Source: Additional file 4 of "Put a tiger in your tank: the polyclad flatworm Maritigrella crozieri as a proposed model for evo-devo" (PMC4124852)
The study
The authors propose the marine polyclad flatworm Maritigrella crozieri as a species for studying the evolution of development. They describe its adults, embryos and free-swimming, ciliated, eyed Müller's larvae, and compare the larvae with those of other animals such as the annelid Platynereis.

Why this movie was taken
It is part of a behavioural assay of larval swimming and light, similar to one used before for Platynereis. Untreated 2-day-old larvae swim in an embryo dish with a light source on the left side. This is a processed copy of another movie (Additional file 3): a threshold filter in Fiji turned the image into pure black and white, so grey levels carry no information. Coloured lines and dots, added with the MTrackJ plugin, are the trajectories of five selected larvae; colour only tells individuals apart. Other larvae are not tracked. It is a single panel of 200 frames. Frame interval, playback speed and scale are not stated, and no clock or scale bar is visible in the frames examined.

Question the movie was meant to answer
How do the larvae move in relation to the light source, and what shape are their swimming paths?

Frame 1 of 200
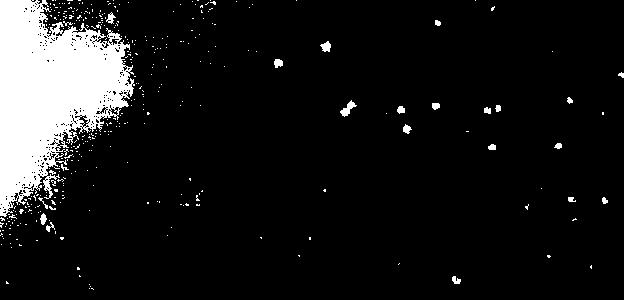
Each larger bright spot is probably a single Müller's larva, the free-swimming stage of this flatworm. Its body is drawn out into eight lobes edged by a continuous band of long cilia, with shorter cilia elsewhere. Hatchlings of this species are reported to be positively phototactic and to swim in a right-handed helix, led by the side bearing the epidermal eye (PMC2876153). In Platynereis, each eyespot contacts the ciliary band directly and slows nearby cilia as the body rotates, which steers the larva (PMC2781859). That short circuit is probably absent here: the flatworm's eyes lie away from the band and connect through the brain, which is thought to coordinate cilia and body muscles for steering (PMC2876153). The assay asks whether 2-day-old animals bias their swimming toward a lamp at one side, and what path they trace.

At the start the larvae are dispersed, with about twenty bodies in the middle and far parts of the dish, some nearly touching. Glare would hide any beside the lamp, but the unthresholded recording of the same scene (Additional file 3) shows no distinct larva there either, so the lamp side starts nearly empty. The smallest specks could be dimly lit larvae, debris or threshold noise. No trajectories are drawn yet, and thresholding erases lobes and eyes, so heading, speed and light preference remain open.

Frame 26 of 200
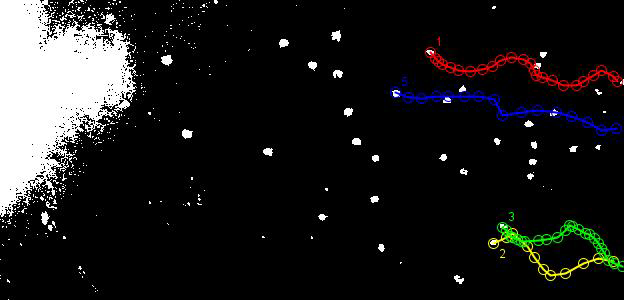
Most larvae are swimming toward the lamp, as expected of positive phototaxis. All four tracked so far enter from the far side and head lampward, and many untracked bodies shift the same way; one has travelled from mid-dish almost to the edge of the glare. Not all join in: an upper mid-dish larva swims once round a closed loop about two body lengths wide and gains nothing, and a few neighbours also stay in place or curl back. Animals looping beside others that stream past are hard to explain by one shared current, though there is no dark or reversed-light control here.

The advancing paths undulate rather than run straight, probably a helix seen in projection, produced by ciliary thrust combined with body rotation. Larva 3 advances in short steps on one leg of its wave and longer steps on the next, but motion in depth could mimic such speed changes. Larva 5 progresses fastest and straightest. The abrupt sideways jog in its drawn track around frame 18 is not a turn: the marker falls briefly on a slower larva heading the other way, while larva 5 itself passes smoothly.

One larger body near the dish's lower edge stayed put, either a non-swimming larva or debris. Several of the smallest specks also never moved, so they are probably debris or dish marks rather than swimming larvae.

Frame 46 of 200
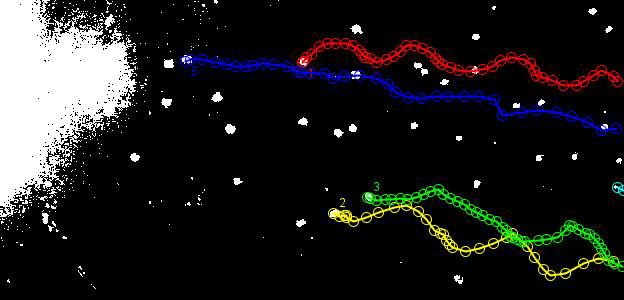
The larvae keep swimming toward the lamp: roughly three-quarters of those that can be followed in clear view gain ground lampward, and none of the four tracked animals turns back. Larva 5 covers about one and a half times the distance of larva 1 along a neighbouring route, while the body at the lower edge stays put. Such unequal speeds favour ciliary self-propulsion over a shared drift, though flow that differs with depth isn't excluded. At the far side, one untracked larva instead swims most of the way round a loop several body lengths across while others pass it, so it is active but not advancing.

The undulation now repeats regularly. Larva 1 adds two similar crests roughly a dozen frames apart, as expected if each wave is one turn of a helix. Larva 2 nearly stalls twice, each time just after a trough, then moves on. That recurrence probably reflects motion toward or away from the camera once per turn, but a rhythmic change in ciliary beating could look the same. Larva 3's uneven stepping is weaker here, and larva 5 also waves, only shallowly.

Two untracked larvae meet mid-dish and separate without stopping. A fifth tracked larva is just entering from the far side.

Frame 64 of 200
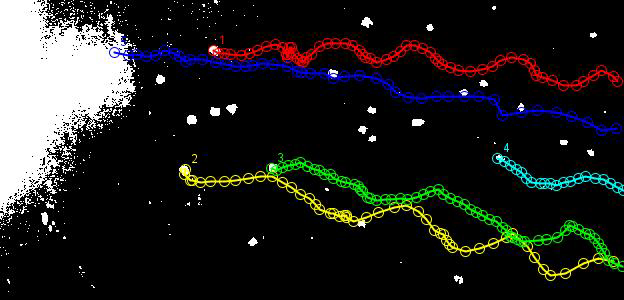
The larvae keep closing on the lamp, and larva 5 and the untracked animal beside it enter the glare. Larva 5's marker then stops, but the larva does not: the unthresholded recording shows it swimming on through the bright patch toward the lamp-side wall, with its neighbour behind.

Progress is intermittent within individuals. Larva 1 crowds its positions into a small knot around frames 46–55, then covers more than three times that distance in the next nine. It does not stop in the knot: it swings to and fro across its path by about a body length, so a complete arrest of its cilia is unlikely, and swimming up or down, or a brief change of heading, fits better. Its wave rhythm also survives, because the crests before and after lie about two dozen-frame turns apart. One untracked larva near the glare also gains little ground while another overtakes it. Such independent lapses argue further against a uniform current.

Larva 2 sprints ahead of larva 3, then slows and hooks sideways just after another trough, its third such slowdown, supporting a link to the helical turn. Larva 4 now advances lampward along a wavy path too, while a far-side larva completes another full loop in about fifteen frames.

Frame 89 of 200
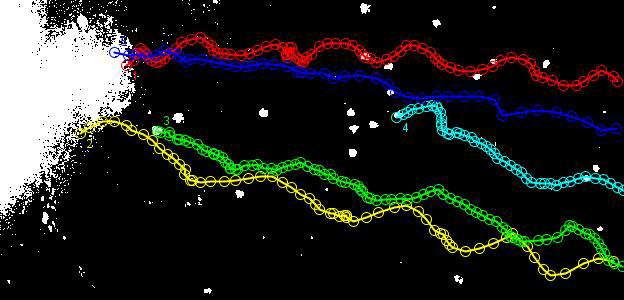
Larvae continue to reach the lamp, but not uniformly. Larva 2 sprints into the glare after its hook, with no slowing beforehand. Larva 1 slows on approach while its waves continue about every dozen frames, covering less ground per wave. If each wave is one body turn, rotation persists as lampward advance falls, perhaps through a changed swimming angle or motion in depth. Neither halts where its marker stops: in the unthresholded recording larva 2 curves on to the lamp-side edge of the field, and larva 1 adds at least one more wave beneath the glare.

Larva 4 swings almost broadside to the lamp, then resumes its lampward course. This could be a steering correction, or an unusually wide helical turn. Larva 3 slows at another trough, then advances steadily.

Several untracked bodies respond less directly. A loose mid-dish group gains little ground, one larva veers toward the dish's lower edge, and one far-side larva and one close to the glare swim tight loops. The five tracks were selected, so they may overstate how consistently the population approaches; the differing courses also argue against one shared current.

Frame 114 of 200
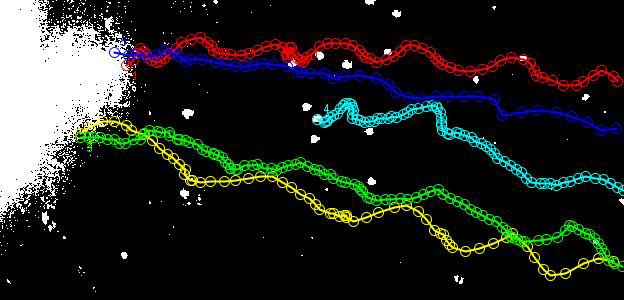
The population still moves mainly lampward, but individual headings now clearly differ. Larva 3 crosses larva 2's old route at a nearly constant pace and enters the glare, so it shows no slowing on approach, unlike larva 1. Beneath the glare, however, the unthresholded recording shows its speed falling to about half as it nears the lamp-side wall and another larva there.

Larva 4 makes a second sharp swing in the same sideways direction, roughly 25 frames after the first, and its lampward advance drops to about a quarter for seven frames before it resumes course. Recurrence makes a single steering correction less likely and favours a wide helical turn, slower than larva 1's dozen-frame waves, although two swings cannot establish a rhythm.

The loose mid-dish group splits: one larva swims lampward, one backs off slightly then heads lampward, one edges away, and one travels toward the lower edge. Another untracked larva close to the glare retreats, meets an incoming animal that passes it, and is already curving back, so its retreat is one side of a loop about two body lengths wide. A far-side larva loops as well. These opposed courses between near neighbours argue against shared drift, and looping shows that a larva can keep swimming without advancing. Phototaxis therefore appears to be a bias rather than a uniform behaviour.

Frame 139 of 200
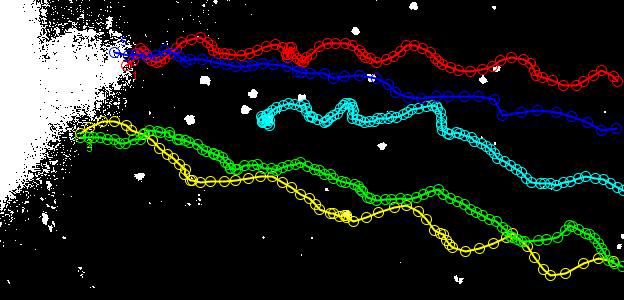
Swimming toward the lamp is now often interrupted by circling. Larva 4 makes a third sideways swing, sooner after the second than the earlier 25-frame gap, which weakens the idea of one slow, fixed helical turn. From about frame 130 its positions crowd into a knot while an untracked larva passes, briefly touching it in view, and continues lampward. The knot is not a halt: the animal keeps moving and by frame 139 has traced most of a loop only about one body length wide. A helix whose axis has turned toward or away from the camera would look like this, as would tight circling; a full ciliary arrest would not. Smooth motion through the pass suggests the marker kept its animal, though a swap cannot be fully excluded.

The larva close to the glare that heads away, curves round and comes back is making another circuit, which takes about 25 frames, and a far-side larva circles in place too. An untracked larva below them does hover from about frame 131, and arrest or swimming straight up or down remain possible for it.

The larva near the lower edge instead runs steadily to the lamp side, so drifting off the direct line did not end its approach. Two mid-dish animals still move edgeward or slightly away, so attraction remains a bias that turns and pauses interrupt.

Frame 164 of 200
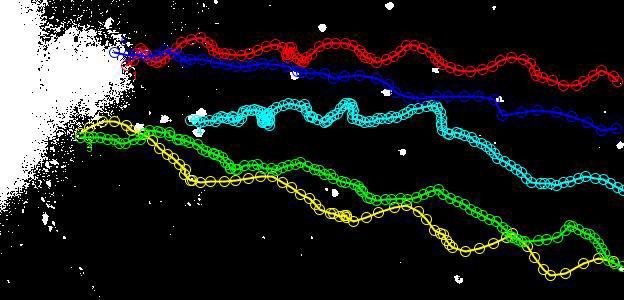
Larva 4's loop is reversible: it comes round in about a dozen frames, close to one of larva 1's wave periods, then from about frame 143 advances lampward with shallower waves, overtaking one larva and passing another without visible disturbance. This fits body rotation continuing while the swimming axis briefly stopped pointing at the lamp, rather than lost responsiveness, though depth is unseen.

Several larvae gather short of the glare but behave differently. The circling one swings away from the lamp again, slowing as an oncoming larva passes it. The one that hovered swims broadside along the edge of the glare before slowing around frame 156, so reaching the lamp side does not always mean entering the glare. Inside the glare, the unthresholded recording shows larvae crowded at the lamp-side edge of the field and still moving, so the early arrivals stayed near the light for a time.

Farther out, two neighbours separate, one swimming steadily lampward and the other curving away. Two mid-dish larvae drift slowly away, and two others curve through half-loops. Larvae in clear view now swim at less than half their typical early speed; animals followed from the start have slowed too, if the frame interval was constant. Fast responders leaving the open dish is therefore only part of the explanation. Young larvae of this species are also reported to swim toward strong light but away from weak light (PMC3995986), so the dimmer far side may attract less, but this assay cannot test that.

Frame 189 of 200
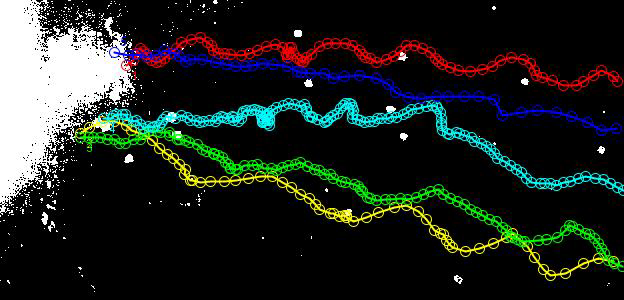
Retreat from the lamp now proves to be part of circling in at least two larvae. One near the upper side swims away until about frame 172 and is heading lampward by 177, closing a loop about two body lengths wide in some 20 frames. Another, below mid-dish, turns back shortly after about 181 and closes a wider loop that took about 45 frames. Their different sizes and timing fit individual steering or undirected looping better than a shared flow, and neither animal holds a course away from the light.

Larva 4 completes a wavy, uneven approach and its marker stops at the glare around frame 185, so all five tracks now end at the lamp side. It overlaps another larva around frames 171–175, so its identity after that is uncertain.

One larva in that crowd curves away along the glare's edge, then starts back lampward. Just behind, the larva that had been circling and a newcomer come together around 177, lose headway and separate sideways; contact could be involved, or they may simply pass at different depths. Farther out, several others drift sideways or away.

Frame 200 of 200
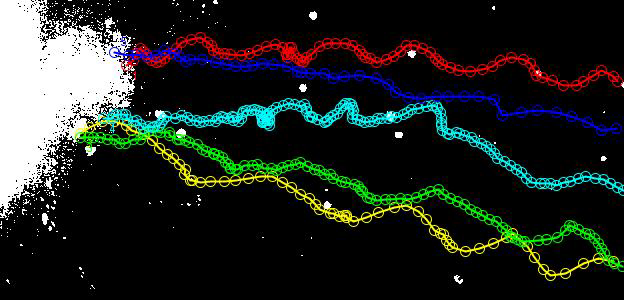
By the end, phototactic approach and other swimming states coexist in the population. Below the tracks, one larva runs steadily into the fringe of the glare. Another, some way behind near larva 2's old knot, is also moving lampward, but on the near side of a second circuit of its loop, so this is not yet a sustained approach. A body at the end of larva 4's track, probably larva 4, advances until about frame 195 and then gains little, so its marker's stop near 185 probably marked the end of tracking rather than a halt.

Farther out, one larva nearly holds position until about 196, then edges away. The looping larva near the upper side swims sideways and increasingly away as it starts its next arc, and several mid-dish animals barely progress. Typical speed in clear view is now only about a fifth of that in the opening frames, and net lampward advance is close to zero, so the remaining animals are swimming weakly, in depth, or around small loops. A new larva appears at the far side.

Overall, the larvae show a lampward bias, with all five selected tracks reaching the light side along wavy paths that match the right-handed helix reported for this species (PMC2876153), although handedness cannot be read from a flat view. Loops, pauses and slowing make the approach probabilistic. Without a dark or moved-lamp control, and with depth unseen, eye-guided ciliary steering remains an inference.

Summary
Müller's larvae swim by ciliary beating. Body rotation during forward thrust turns their paths into helices, reported as right-handed in this species (PMC2876153), and pigment-shaded eyes could bias the heading through the brain, although neither cilia nor eyes are visible here. Larvae start dispersed (frame 1). By frame 46, four tracked animals and most untracked neighbours are moving lampward at unequal speeds, while a few swim in loops. Larva 5 reaches the glare by about frame 54, larvae 2 and 1 by about 76 and 82, and larva 3 by about 101. The unthresholded recording of the same scene (Additional file 3) shows these larvae swimming on beneath the glare toward the lamp-side wall, so the markers stop before the animals do. Larva 4 takes longest: it makes broad sideways swings, traces a loop about one body length wide from about frame 131 to 143, then resumes and reaches the glare around 185. Untracked larvae increasingly circle, hover or move sideways, and apparent retreats in at least three are the far sides of closed loops. Typical speed in clear view falls to about a fifth of its early value, if frame timing was constant. At frame 200 some larvae still approach while others barely progress or edge away. Such independent movements favour self-propulsion over a shared current, with light probably biasing rather than dictating direction.

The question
The movie answers partly. Larvae move mainly toward the lamp: all five selected tracks end at the lamp side, and roughly three-quarters of larvae that could be followed in frames 21–40 gained ground lampward. Their paths undulate; larva 1 repeats similar waves about every dozen frames, whereas larva 5 runs straighter and larva 4 swings more widely. This matches helices in projection, but without depth their three-dimensional form and handedness cannot be read here. Other larvae trace closed loops about two to four body lengths wide, each lasting roughly 15–45 frames, from the first frames onward. There is no dark or moved-lamp control, and track selection may exaggerate consistency, so positive phototaxis is supported rather than proven by this movie alone.

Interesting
First, larva 2 repeatedly slows just after a trough, and larva 1 keeps its wave timing while its advance falls. Rotation and forward progress may be partly separable, perhaps through a changed helix angle. Confidence is low to moderate, because depth is unseen. Two-camera, high-speed tracking of body rotation and cilia would test this.

Second, larva 1 (around frames 46–55) and larva 4 (131–143) stop advancing but keep moving, larva 1 to and fro and larva 4 round a small loop lasting about one of larva 1's wave periods. This argues against complete ciliary arrest and suggests that the helix axis briefly turned away from the lamp, perhaps up or down. I am confident that both kept moving, less so of the cause, and larva 4 touched a neighbour in view just beforehand. Imaging cilia and depth together during light steps would help.

Third, larvae that seem to retreat and return are often circling, and the larvae left in clear view slow down. Weak stimulation far from the lamp, fatigue, vertical swimming or a change of state could contribute; young larvae of this species are reported to avoid weak light while approaching strong light (PMC3995986). The loops are clear, but their cause is not. Infrared tracking of the same larvae through dark, moved-lamp, graded-light and eye-ablation trials would separate light responses from undirected turning.

